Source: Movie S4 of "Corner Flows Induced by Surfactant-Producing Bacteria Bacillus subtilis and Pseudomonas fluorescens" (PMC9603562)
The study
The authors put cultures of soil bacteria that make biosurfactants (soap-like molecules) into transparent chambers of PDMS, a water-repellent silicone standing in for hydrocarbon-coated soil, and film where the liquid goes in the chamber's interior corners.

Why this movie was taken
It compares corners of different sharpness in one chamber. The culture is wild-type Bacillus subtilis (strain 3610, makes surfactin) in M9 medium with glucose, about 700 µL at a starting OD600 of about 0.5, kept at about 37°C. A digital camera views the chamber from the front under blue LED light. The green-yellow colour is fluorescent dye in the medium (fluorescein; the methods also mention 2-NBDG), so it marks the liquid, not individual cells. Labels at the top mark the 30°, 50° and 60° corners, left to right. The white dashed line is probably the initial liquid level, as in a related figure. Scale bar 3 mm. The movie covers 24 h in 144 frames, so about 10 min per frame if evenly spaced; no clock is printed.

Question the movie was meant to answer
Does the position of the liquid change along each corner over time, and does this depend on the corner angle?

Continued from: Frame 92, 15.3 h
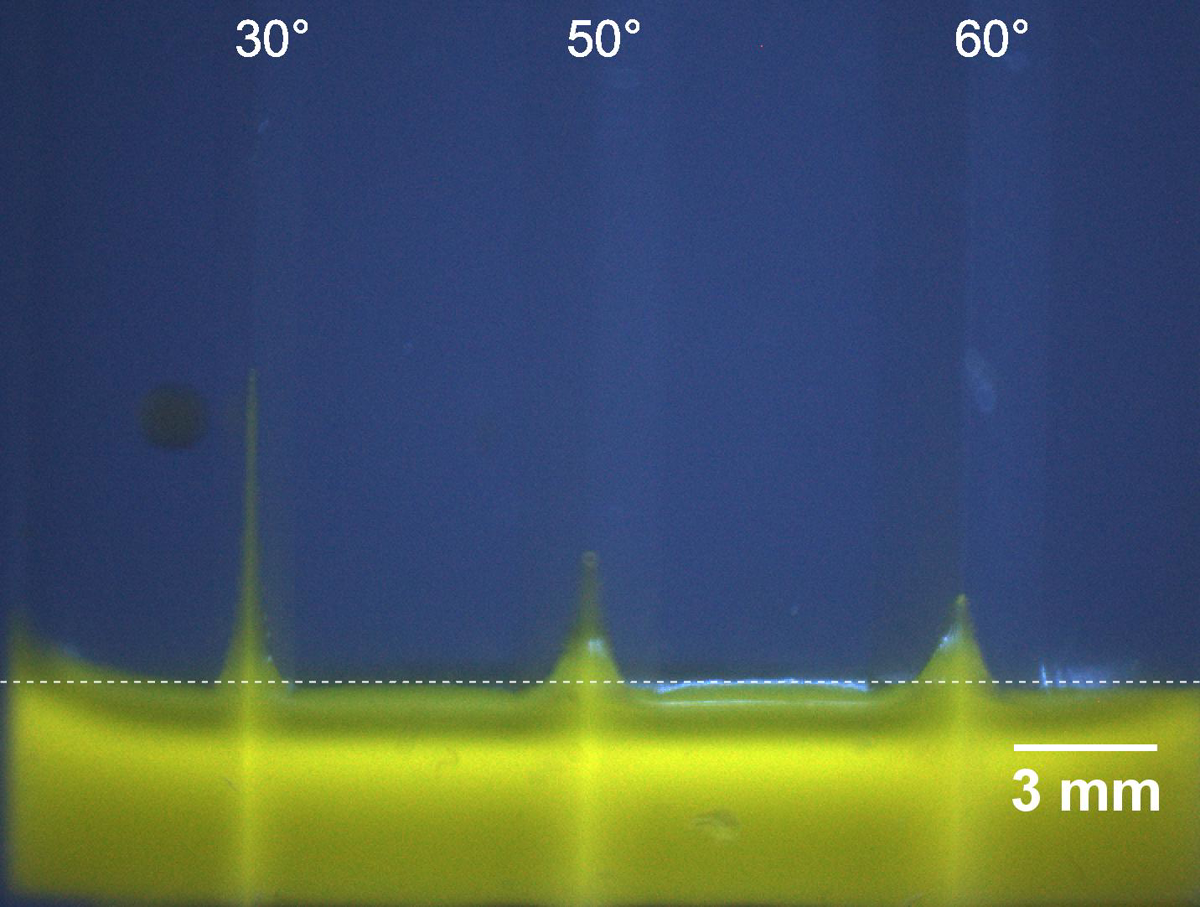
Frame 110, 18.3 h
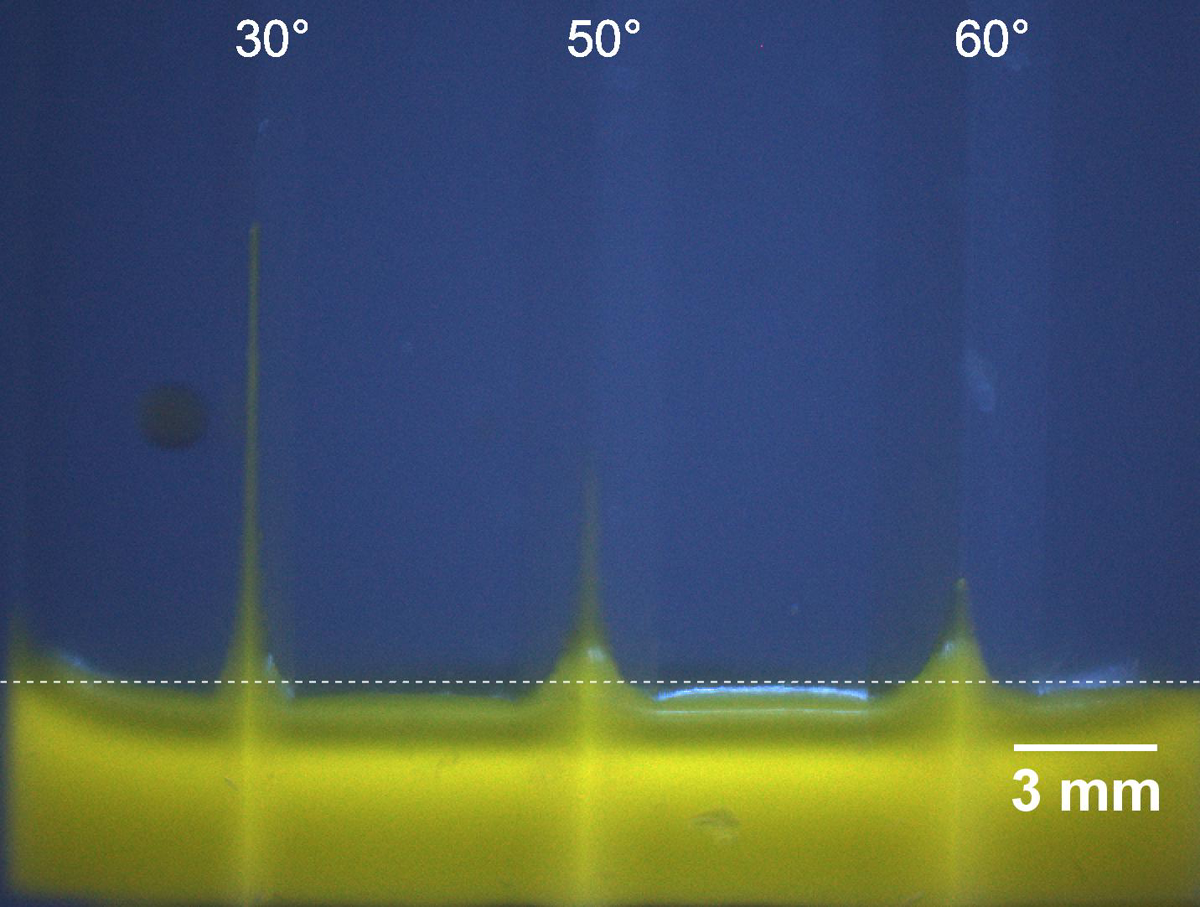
The culture has now probably become wetting enough to climb the 50° corner as well. The front there is already rising at about 0.3 mm per hour at the start of this interval, carrying the bead with it; the bead fades and is gone by about 17 h as the tip thins. The front draws out into a faint finger, lengthening from 2.8 to about 4.4 mm above the dashed line. Its pace increases to roughly 1 mm per hour, overtaking the 30° front in the last hour. Because the climb restarts and quickens before the bead is lost, better wetting is a likelier cause than its removal, and the bead may only have been the blunt end of the liquid or a bubble carried on it.

The 60° peak gains only about 0.3 mm, reaching 2.2 mm. If wetting is similar everywhere, the contact angle probably lies near 60–65°, between these two thresholds.

The 30° finger reaches about 9.6 mm, quickening to about 1.7 mm per hour near 16.6 h before slowing after 17.3 h. It recovers once its tip has passed the level of the wall drop, which supports a local hindrance there and weakens stationary phase as the reason for its earlier slowdown. The main surface sinks about 0.3 mm, probably mostly by evaporation, which could further concentrate surfactin.

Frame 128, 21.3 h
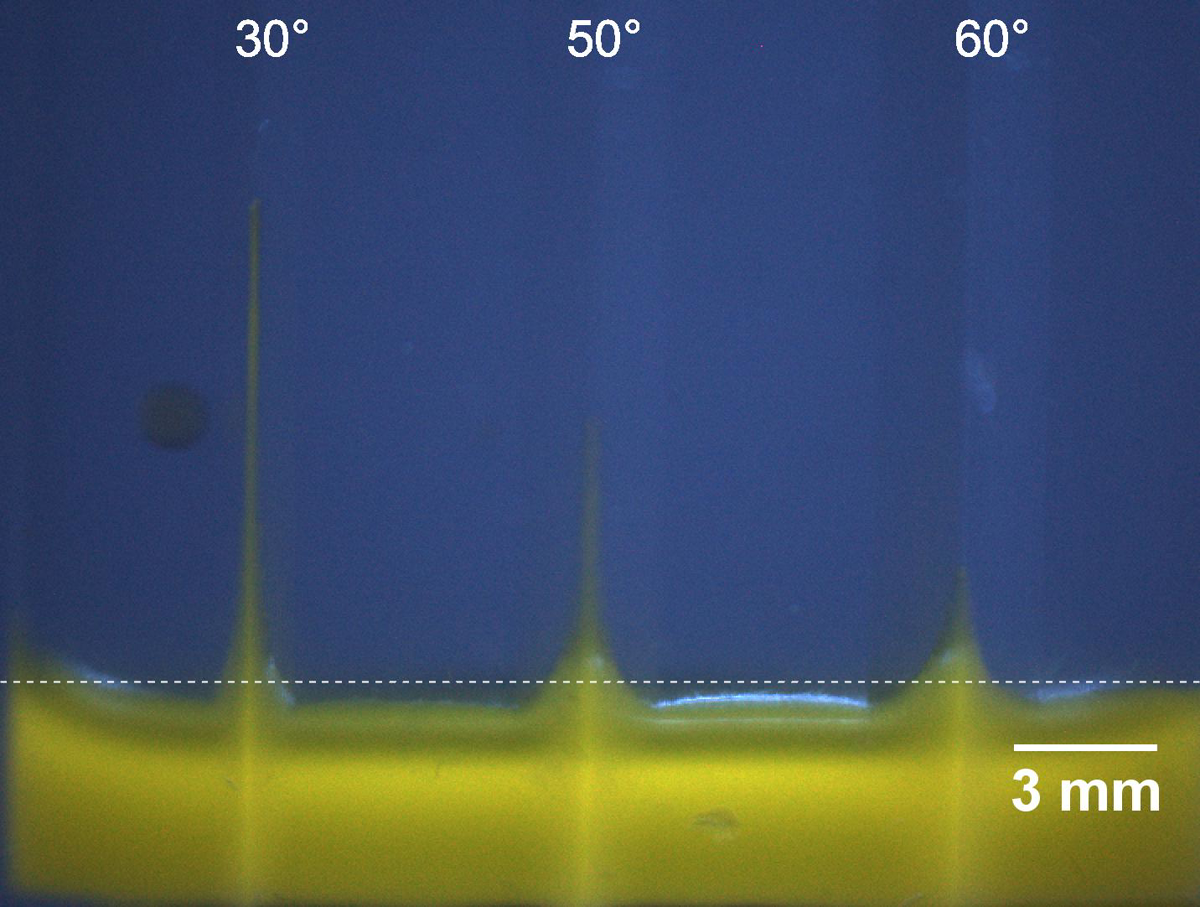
The culture's capillary climb is now largely stalling. The 30° finger gains only about 0.5 mm, reaching 10.15 mm, and crawls at roughly 0.1 mm per hour after 19.3 h. The 50° finger rises about 1 mm to 5.5 mm by about 19.6 h, then holds still. The two do not slow in step: the 30° front has been losing speed since about 17.3 h, while the 50° front was still running fast at 18.5 h. A single culture-wide cause, such as surfactin production falling in nutrient- or oxygen-limited cells, is therefore not needed.

Established fingers should not stop merely because production does. Evaporation along thin threads may now balance inflow, too little surfactin may reach the dry PDMS ahead, or gravity may limit how high liquid can stand in a moulded corner that is not perfectly sharp. In companion movies, 30° fingers of wild-type *B. subtilis* and *Pseudomonas fluorescens* also lose speed at about 11 mm, but after only about 9–11 h, which fits a limit set by height better than one set by culture age. The abrupt 50° halt also fits local pinning.

The 60° peak still gains about 0.2 mm, reaching 2.35 mm with a finer tip, so wetting has probably not stopped improving everywhere. The main surface sinks about 0.2 mm further, consistent with evaporation. The bulk dye signal also dims slightly, so very thin fronts could be missed.

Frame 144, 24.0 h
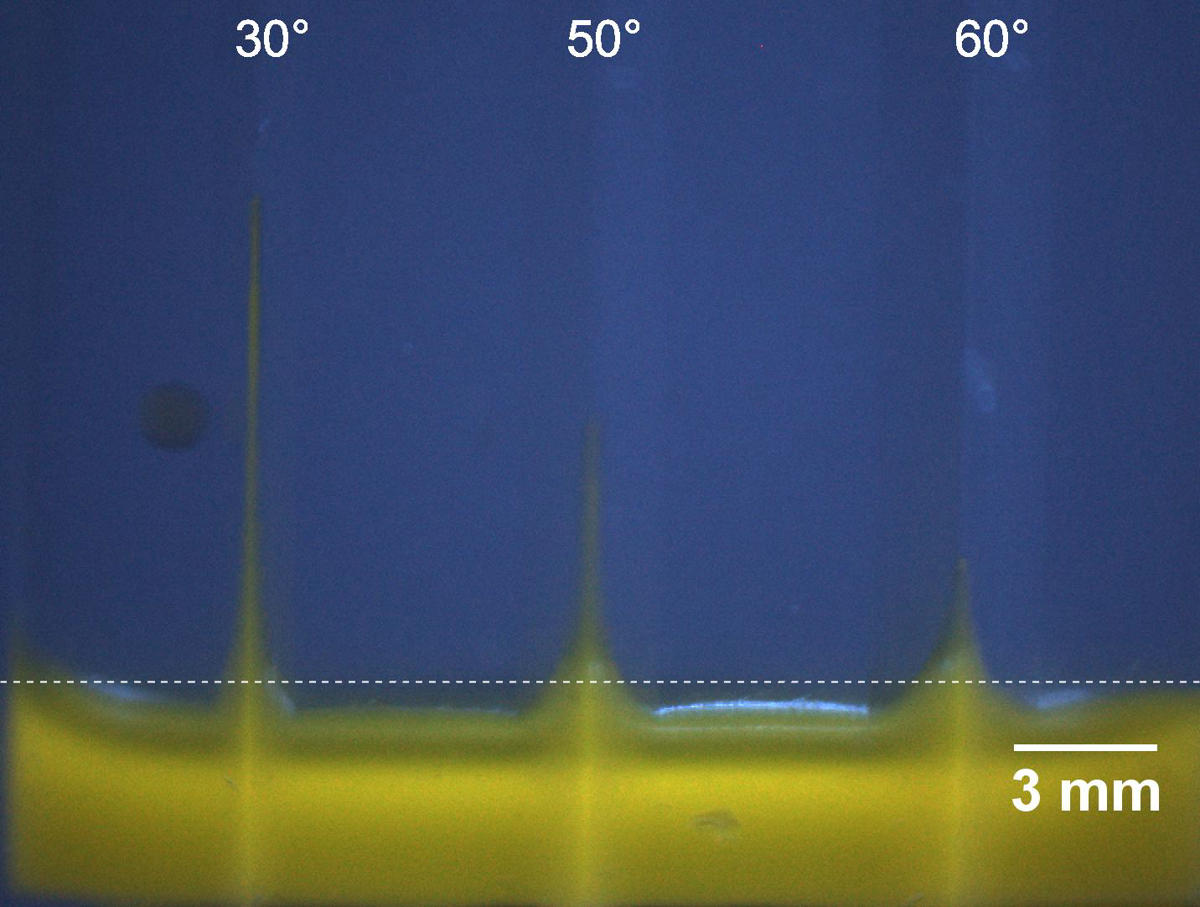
The culture has nearly reached a standing balance, with its medium held up in the corners rather than advancing. The 50° finger stays at about 5.5 mm above the dashed line, the 30° finger gains only about 0.1 mm to 10.2 mm, and the 60° peak rises from about 2.35 to 2.55 mm, slightly sharpening its tip. The main surface sinks another 0.15 mm or so, yet the fingers neither retreat nor break. Inflow is therefore probably replacing evaporation, or the fronts are pinned; lower surfactin output could contribute, but cannot be read here.

The scattering band between 50° and 60° sinks with the liquid edge, further weakening the idea of cells creeping upward. It could be edge-bound pellicle or simply scattered light.

Over 24 h, final height follows corner sharpness. The 60° peak stands about 3.1 mm above the sunken surface, probably about 1.2–1.8 capillary lengths, so it may still be a bounded meniscus, consistent with a contact angle just above its 60° threshold. Dye alone cannot name the cause, but in the companion movie of a surfactin-deficient mutant no corner rises above the surrounding liquid in 24 h, which makes surfactin the likely agent.

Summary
*Bacillus subtilis* probably changed its own habitat by making its medium wet PDMS. In other work, crowded cells switch on surfactin synthesis, and the secreted lipopeptide adsorbs at interfaces. A lower contact angle lets converging walls draw liquid up, most easily in sharp corners. Cells and surfactin were not visible here; the dye showed only the liquid.

At 0 h the culture bulged between corners and was held out of them. It closed the gaps by 0.7 h, too early for much growth, so carried-over surfactin or settling may have helped. Small peaks crossed the starting line at about 1.8–2.2 h and rose slowly, then faster from 6 to 12 h. By 12–15 h the culture was probably truly climbing the 30° corner, with a slower stretch from 13.3 to about 15.5 h beside a drying wall drop. At 50° it stood still from about 12.8 to 14.7 h, then restarted and drew out a finger that ran fastest near 18 h. The 60° peak stayed short. Both fingers nearly stopped after 19–20 h but did not retreat as the main surface sank, suggesting that inflow balanced evaporation or the fronts were pinned.

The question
Yes: liquid rose along every corner, and it rose higher in sharper ones. Heights above the dashed line at 30°, 50° and 60° were about 0.5, 0.35 and 0.2 mm at 3.2 h; 4.2, 2.4 and 1.4 mm at 12.3 h; 9.6, 4.4 and 2.2 mm at 18.3 h; and 10.2, 5.5 and 2.55 mm at 24 h. The ranking held throughout, although speeds did not always follow it.

The movie answers clearly for this chamber, but with one corner per angle it cannot show reproducibility. A companion wild-type movie also shows a 30° finger far taller than its 60° peak. This movie alone does not establish the cause. In a companion movie of a surfactin-deficient mutant the liquid slowly fills a 60° gap but rises along no corner in 24 h, which points to surfactin. Surfactin was not measured, and the exact climbing thresholds remain inferred.

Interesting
1. The 30° finger lost speed near 10 mm at 17–19 h, whereas in companion movies of wild-type *B. subtilis* and *P. fluorescens* it did so near 11 mm at about 9–11 h. A height limit, from evaporation along the thread or a slightly rounded corner, fits better than ageing of the cells. Confidence is moderate. Test it by varying humidity and corner radius, and by adding surfactin after the halt.

2. Scattering material gathered along the liquid edge from about 7 h and sank with it. Similar streaks appear with the surfactin-deficient mutant, so surfactin is not required. It could be edge-bound pellicle, dried residue, condensation or reflected light. Confidence in pellicle is low. Compare matrix mutants (*epsA–O*, *tasA*) and sterile medium, with a membrane stain.

3. The bulk dye glow shifted to longer wavelengths: its shorter-wavelength part fell by about a fifth from 3 to 24 h while its longer-wavelength part rose slightly. The mutant culture shows the same, so surfactin is not needed. Simple bleaching or acid quenching should dim both parts, so re-absorption in dye concentrated by evaporation, turbidity or a cell product is likelier. The shift is clear, its cause uncertain. Measure pH, OD and emission spectra alongside sterile dyed medium.

